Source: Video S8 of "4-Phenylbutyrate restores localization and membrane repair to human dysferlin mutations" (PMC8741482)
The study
Dysferlin is a muscle membrane protein involved in membrane repair; its loss causes a muscular dystrophy. The authors measure the surface localization of patient missense mutants in cultured cells, and test the drug 4-phenylbutyrate (4-PBA) on mutant dysferlin in cells and in mouse muscle.

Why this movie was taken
It belongs to a set of four comparing wild-type and dysferlin-mutant (L1360P) myofibres, each with vehicle or 4-PBA. This one is most likely a wild-type (C57BL/6NJ, +/+) fibre from the EDL leg muscle, kept 24 h in culture with DMSO vehicle; if it is Video S9, the fibre is wild type with 1 mM 4-PBA. The bath is PBS with 1 mM calcium, glucose and FM1-43 (green), a dye that normally does not cross the membrane; green inside a fibre reports dye entry. A 405 nm laser wounds the membrane for 5-10 s; the white arrow presumably marks the target. Confocal, single panel, room temperature; imaging starts before wounding, frames 1.1 s apart, about 3 min. No scale given.

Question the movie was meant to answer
After a laser wound, does dye enter the fibre, where, and how does the signal change with time?

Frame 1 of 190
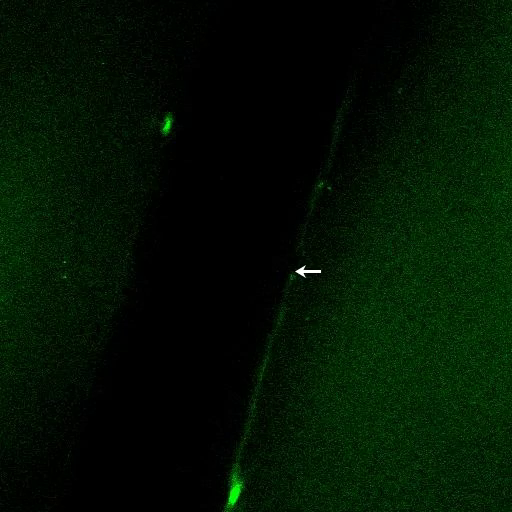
The muscle fibre is intact at this baseline: its sarcolemma is keeping FM1-43 out, so the cytoplasm stays dark as a broad band between two regions of dye-filled bath. The dye fluoresces weakly in water and much more strongly in lipid, and it inserts into the outer membrane leaflet without normally crossing. That explains the thin line of signal along the sarcolemma on the arrow side; the opposite edge is barely labelled, perhaps because it lies at a different focal depth. The cytoplasm sits at the bottom of the display range, so only fairly strong dye entry would show.

Two compact bright spots sit on the fibre's edges, one on each side and both away from the target. They hold dye in lipid already, so they are not products of this wound; they could be attached cell remnants, a satellite cell or earlier small damage. Two dim grains of dye also lie on the membrane at the arrow tip, so a later spot there need not be a wound mark.

The laser will open the sarcolemma, probably at the arrow. Dye entering through the hole would bind the fibre's abundant internal membranes and brighten there. Calcium would enter too, and in other work it drives dysferlin and annexin A2 to the injury, where they help repair the membrane [PMC7565960]. If the membrane reseals, dye entry should slow and the signal should plateau; if it stays open, the signal should keep rising and spreading. Dysferlin itself is not labelled, so this movie reports only dye entry.

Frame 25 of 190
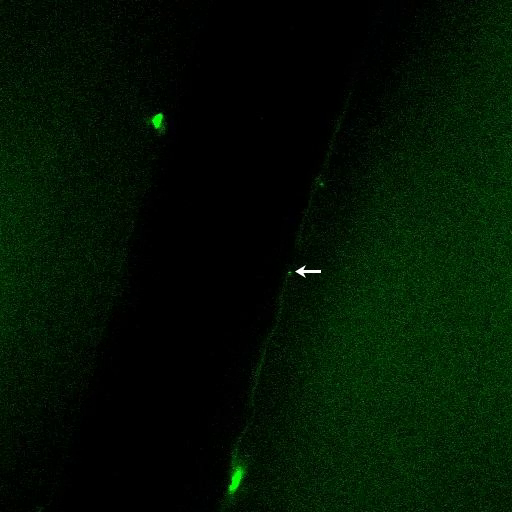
The fibre is still excluding FM1-43 about 26 s in. The cytoplasm beside the target stays as dark as at baseline, and no signal spreads inward from the sarcolemma. The frames do not show the laser firing, but in sister recordings from this study the target bleaches abruptly at about 5.5 s or starts gaining dye at about 10 s. If this fibre had the same timing, the pulse has already been given, and any breach has admitted little dye.

The sarcolemma changes most at the arrow. Two dim grains of dye, present since the first frame, become one compact point whose peak brightness roughly doubles between about 9 and 22 s and then starts to ease. That timing would suit a small wound mark. However, the spot's total signal ends within about 10% of its starting value, and a speck just outside the membrane farther up the fibre also sharpens for a few seconds early in this rise. A pre-existing fold or attached vesicle moving into focus therefore explains it at least as well. A sister fibre with an open wound, probably the untreated mutant, behaves differently: its dye patch is still growing at this time.

The membrane line becomes thinner and fainter while both edge bodies shift gradually and change shape. That fits slight fibre movement or focal drift better than dye loss or membrane remodelling. The edge body opposite the target brightens without any dye spreading into the fibre beside it, so it gives no evidence of a leak.

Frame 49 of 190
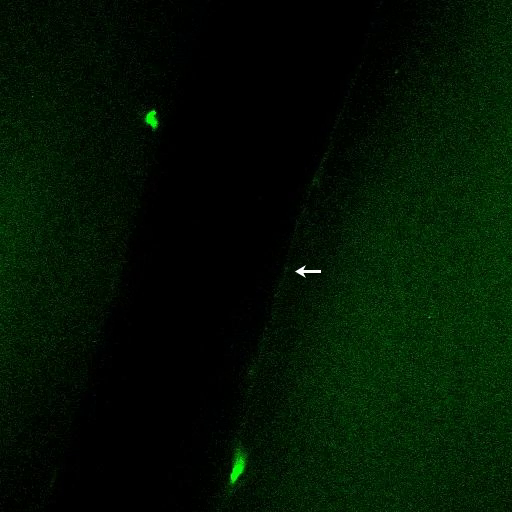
The fibre still shows no detectable FM1-43 entry at about 53 s. The cytoplasm behind the target stays as dark as before, although its internal membranes would brighten strongly if much dye reached them. The fibre also keeps its outline, without the local shortening or bulging that a large calcium influx could cause. If the laser fired at the time seen in the sister recordings, about 40 s of open wound should have shown by now, so a breach was either very small, quickly sealed, out of this section or never made; the frames cannot separate these.

The point of dye at the arrow fades to less than a third of its peak until it is barely visible. A persistent leak should gain dye, so this weakens the case for a growing wound there. The sarcolemma dims along much of its length at the same time, as does the other membrane speck, while the edge bodies keep shifting slowly and the opposite fibre edge becomes slightly better defined. Together these changes suggest that the fibre is tilting or drifting through the focal plane, rather than its membrane losing dye or being internalized.

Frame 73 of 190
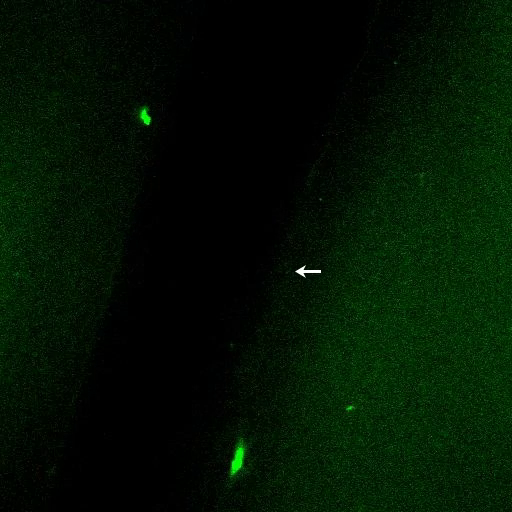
The fibre remains impermeable to FM1-43 at about 79 s, with no dye front or local patch in the cytoplasm behind the target. A large open wound would be expected to label the internal membranes over a growing area, as it does in the sister fibre that is probably the untreated mutant, so none is evident in this optical section. The laser pulse leaves no visible trace here, although it has probably been given if the sister recordings' timing applies.

The sarcolemma on the target side fades further, leaving only faint traces toward the upper part of the fibre, and its edge near the arrow becomes diffuse and recedes slightly from the tip. Late in the interval a small speck appears at the edge between the arrow and the lower body, away from the target. The edge bodies creep gradually while keeping their strong signal, the opposite one moving outward. Continued slow fibre movement or focal drift, bringing other parts of the surface into the section, explains this better than contraction, since the fibre does not clearly shorten or narrow, or than membrane loss, which should have admitted dye. The drift also limits the evidence: a small dye patch confined to the target membrane could now lie out of focus.

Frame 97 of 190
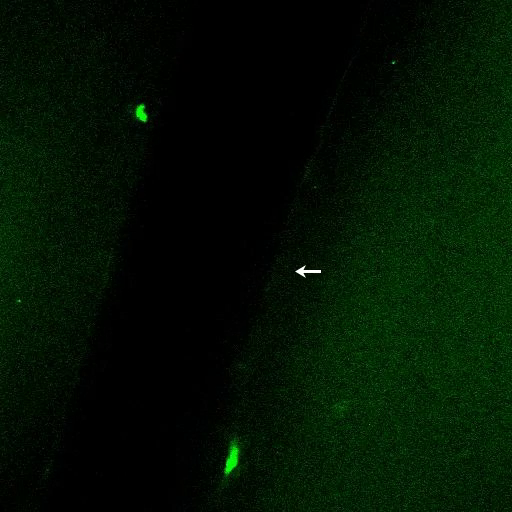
The fibre is still excluding FM1-43 at about 106 s: the cytoplasm beside the target stays dark, and no patch has formed on the nearby sarcolemma, although that membrane is out of focus for most of the interval.

The speck between the arrow and the lower edge body brightens until about 100 s without spreading and then vanishes within a few seconds. A brightly labelled particle in the bath blurs away at the same time, and the sarcolemma reappears as a fine line above the arrow between about 101 and 106 s. The lower edge body, which had been creeping up along the fibre, also reverses its course. The focal plane has therefore probably begun to shift relative to the fibre at about 100 s, over several seconds rather than in one jump. The line's return supports the earlier reading that its fading was optical, not loss or internalization of membrane.

Both fibre edges have moved slightly in the same direction, leaving the arrow tip outside the membrane. That fits displacement of the whole fibre better than the contraction a calcium-flooding wound could cause.

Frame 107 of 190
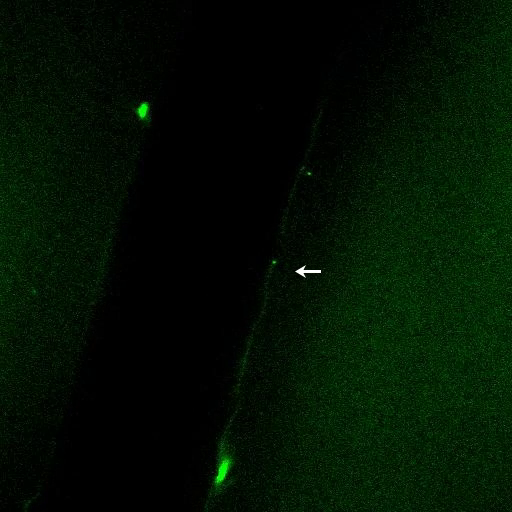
The fibre still excludes FM1-43 at about 117 s: the sarcolemma on the target side comes into view as a nearly continuous line down to the lower edge body, and no dye spreads into the cytoplasm behind it. Because the dye sits mainly in the outer leaflet, this line marks the cell surface rather than a leak. The membrane sharpens over about 10 s along much of its length, while a bath particle disappears, the bath itself dims by several per cent and the fibre edges shift. This points to continued refocusing or fibre movement, rather than new dye uptake.

A point of dye on the membrane beside the arrow reappears and brightens over the same seconds, reaching about the same peak as it had at 22 s. It is therefore probably the earlier spot returning to focus, since another speck farther up the membrane brightens too. Through roughly 95 s it has gained no measurable dye. Whether it is a pre-existing fold or vesicle, or includes a small sealed wound mark, cannot be told, but a continuing leak there should have made it brighter and larger.

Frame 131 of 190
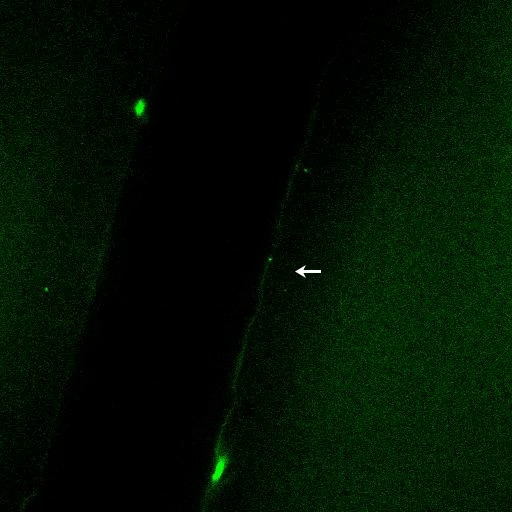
The fibre still keeps FM1-43 out at about 143 s: the cytoplasm behind the target stays dark, with no growing patch on the sarcolemma. In other laser-wounding work, dye entry into wild-type fibres halts rapidly [PMC3362551], and myotubes that reseal gain dye for about 80 s before reaching a plateau [PMC7409186]. A sister fibre in this series, probably wild type with 4-PBA, gains only a compact mark at its target. Here the point of dye beside the arrow is the only candidate for such a mark, and it is no stronger than it was about two minutes earlier. Either sealing was quick and left little dye, or the membrane was never opened in this section. Dye exclusion alone therefore cannot be credited to dysferlin-dependent repair.

The point dims for several seconds and then recovers, while its total signal stays nearly level and it neither enlarges nor spreads inward. It moves slightly together with the other membrane speck, both edge bodies and the fibre edges, so it is probably fixed to the surface and carried by drift of the whole fibre. The target-side sarcolemma remains a continuous fine line, with no sign of local contraction.

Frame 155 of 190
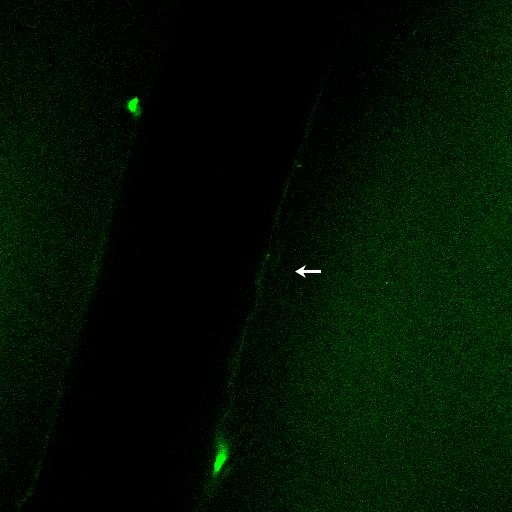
The fibre is still excluding FM1-43 at about 169 s: no patch or spreading signal appears in the cytoplasm behind the target, where internal membranes would reveal substantial dye entry. With most of the recording over, an early wound left open looks less and less likely, at least in this optical section. A wound that sealed before much dye entered, and one that was never made, would still look the same here.

The point beside the arrow holds its strength until about 155 s and then falls to roughly half its peak, so it is not accumulating dye as an open wound would. The target-side sarcolemma becomes fainter and more diffuse along its lower part, while the opposite edge gains a slightly clearer line. Both edges shift the same way without evident narrowing, and the upper membrane speck comes to lie closer to the sarcolemma. The fibre is probably drifting with a slight roll or tilt, rather than contracting or internalizing membrane.

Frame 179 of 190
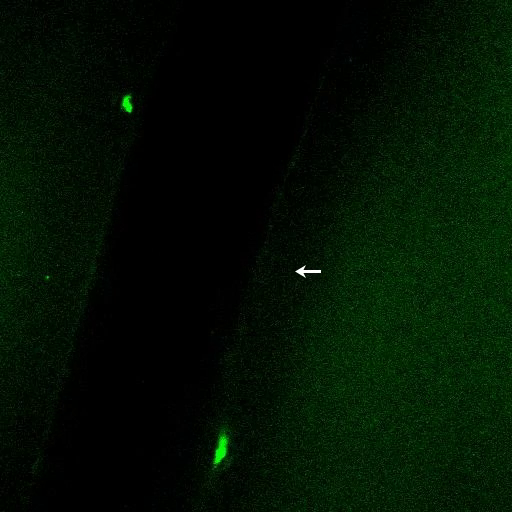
The fibre still excludes FM1-43 at about 196 s: its cytoplasm remains dark behind the target, and no bright patch develops along the sarcolemma there. With only about 12 s left, the movie has shown no lasting leak in this optical section. It still cannot separate rapid sealing from an injury that was never made or lay out of focus.

The target-side sarcolemma loses its sharp line over roughly 20 s, mainly between the arrow and the lower edge body, and the pinpoint beside the arrow fades with it. The edge there becomes a diffuse slope no brighter than the bath, whereas dye bound to the fibre's internal membranes should be brighter than the bath. The edge bodies stay strongly labelled but shift in different directions, one outward and the other along the fibre. Slow tilt or focal drift therefore remains the likeliest cause, rather than dye entry or membrane internalization.

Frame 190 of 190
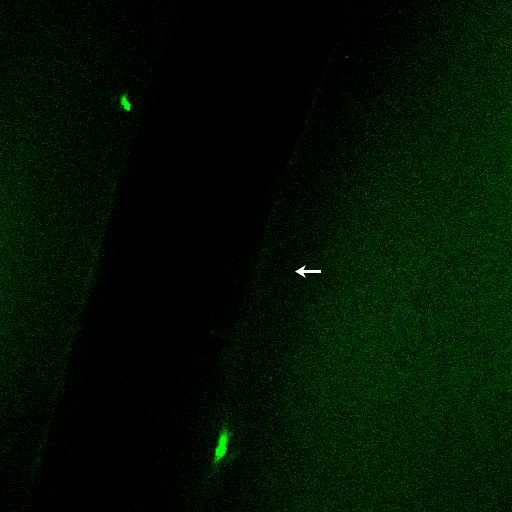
The fibre ends the recording, at about 208 s, still excluding FM1-43: its cytoplasm stays dark behind the target, and no patch forms on the nearby sarcolemma. A faint short streak lies just inside the diffuse edge, between the arrow and the lower edge body. It neither grows nor spreads, and it lies at nearly the same distance from the lower body as the speck that came and went between about 79 and 103 s, also while the target-side membrane was blurred. It is therefore probably the same surface fold or adhering particle, back in focus, rather than a leak. The target-side membrane stays blurred and both edge bodies shift only slightly, which fits continuing drift rather than contraction.

Over the whole movie, no lasting dye entry is detectable in this optical section. That is compatible with a wild-type fibre sealing a small wound quickly, but no frame shows an injury or its closure, so repair itself is not demonstrated. Dysferlin's contribution, and any effect of 4-PBA, can be judged only against mutant fibres given a verified, comparable wound.

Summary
The sarcolemma separates a muscle fibre's interior from the dye-filled bath. FM1-43 labels its outer leaflet, and a breach would let dye bind internal membranes and brighten there. In other work, calcium entering a wound drives dysferlin and annexin A2 to the injury, where they help seal it [PMC7565960].

Here the fibre excluded detectable dye from the first frame to the end, about 208 s. The cytoplasm behind the arrow stayed dark, and no enlarging patch formed on the nearby membrane. Dim grains of dye at the arrow tip, present when recording began, became a single point whose peak roughly doubled between about 9 and 22 s, with little change in total signal. It faded by 53 s, regained the same peak by about 117 s, halved by 169 s and was lost by about 196 s. It never spread inward or gained dye overall. The target-side sarcolemma dimmed, sharpened and blurred over similar periods, so changing focus probably explains most of this. The fibre slid away from the arrow with its width steady to within about 5%. Two strongly labelled bodies at its edges were present throughout and shed no visible dye into it.

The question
The movie answers this partly. No dye entry is detectable in this optical section, so there is no entry site or rising signal to describe beyond the point at the arrow. Frames 1, 49, 107, 155 and 190 all show dark cytoplasm behind the target; frames 21 and 107, with a sharp point of equal peak, are the most informative, while blur limits frames 49 and 190.

No frame reveals the laser firing. In sister recordings the target bleaches at about 5.5 s or gains dye from about 10 s, so the pulse probably came early here too. One sister fibre, probably the untreated mutant, grows a large dye patch for most of its recording; nothing like that occurs here. The brightening of the point at 9 to 22 s suits that timing, but the grains were there beforehand and refocusing explains the change as well. Fast sealing, a tiny or out-of-focus breach, and no breach at all remain possible. The cytoplasm lies at the bottom of the display range, so weak entry could be hidden. Dysferlin-dependent repair and any 4-PBA effect cannot be judged from this fibre alone.

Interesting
1. The point at the arrow reaches almost the same peak and total signal at 22, 117 and about 150 s. If it includes a wound mark, that wound stopped taking up dye within about 20 s of starting to record. That it stopped gaining dye is likely; that it is a wound is a guess. Raw images with a logged laser pulse, and a z-stack before and after it, would test this.

2. Two membrane specks, one near the arrow and one farther up, keep their spacing to within about 2% from the start to about 187 s while the fibre moves. This argues against strong local contraction, and so against a large calcium influx there. I am moderately confident, since tilt affects spacing. Calcium imaging with focus-locked z-stacks would test it.

3. The edge bodies hold concentrated dye beside unlabelled cytoplasm. They could be damaged satellite cells, other attached cells or membrane debris, outside the fibre's permeability barrier. Their separateness is likely; their identity is a guess. Pax7 and nuclear staining, with a dead-cell dye, could identify them.

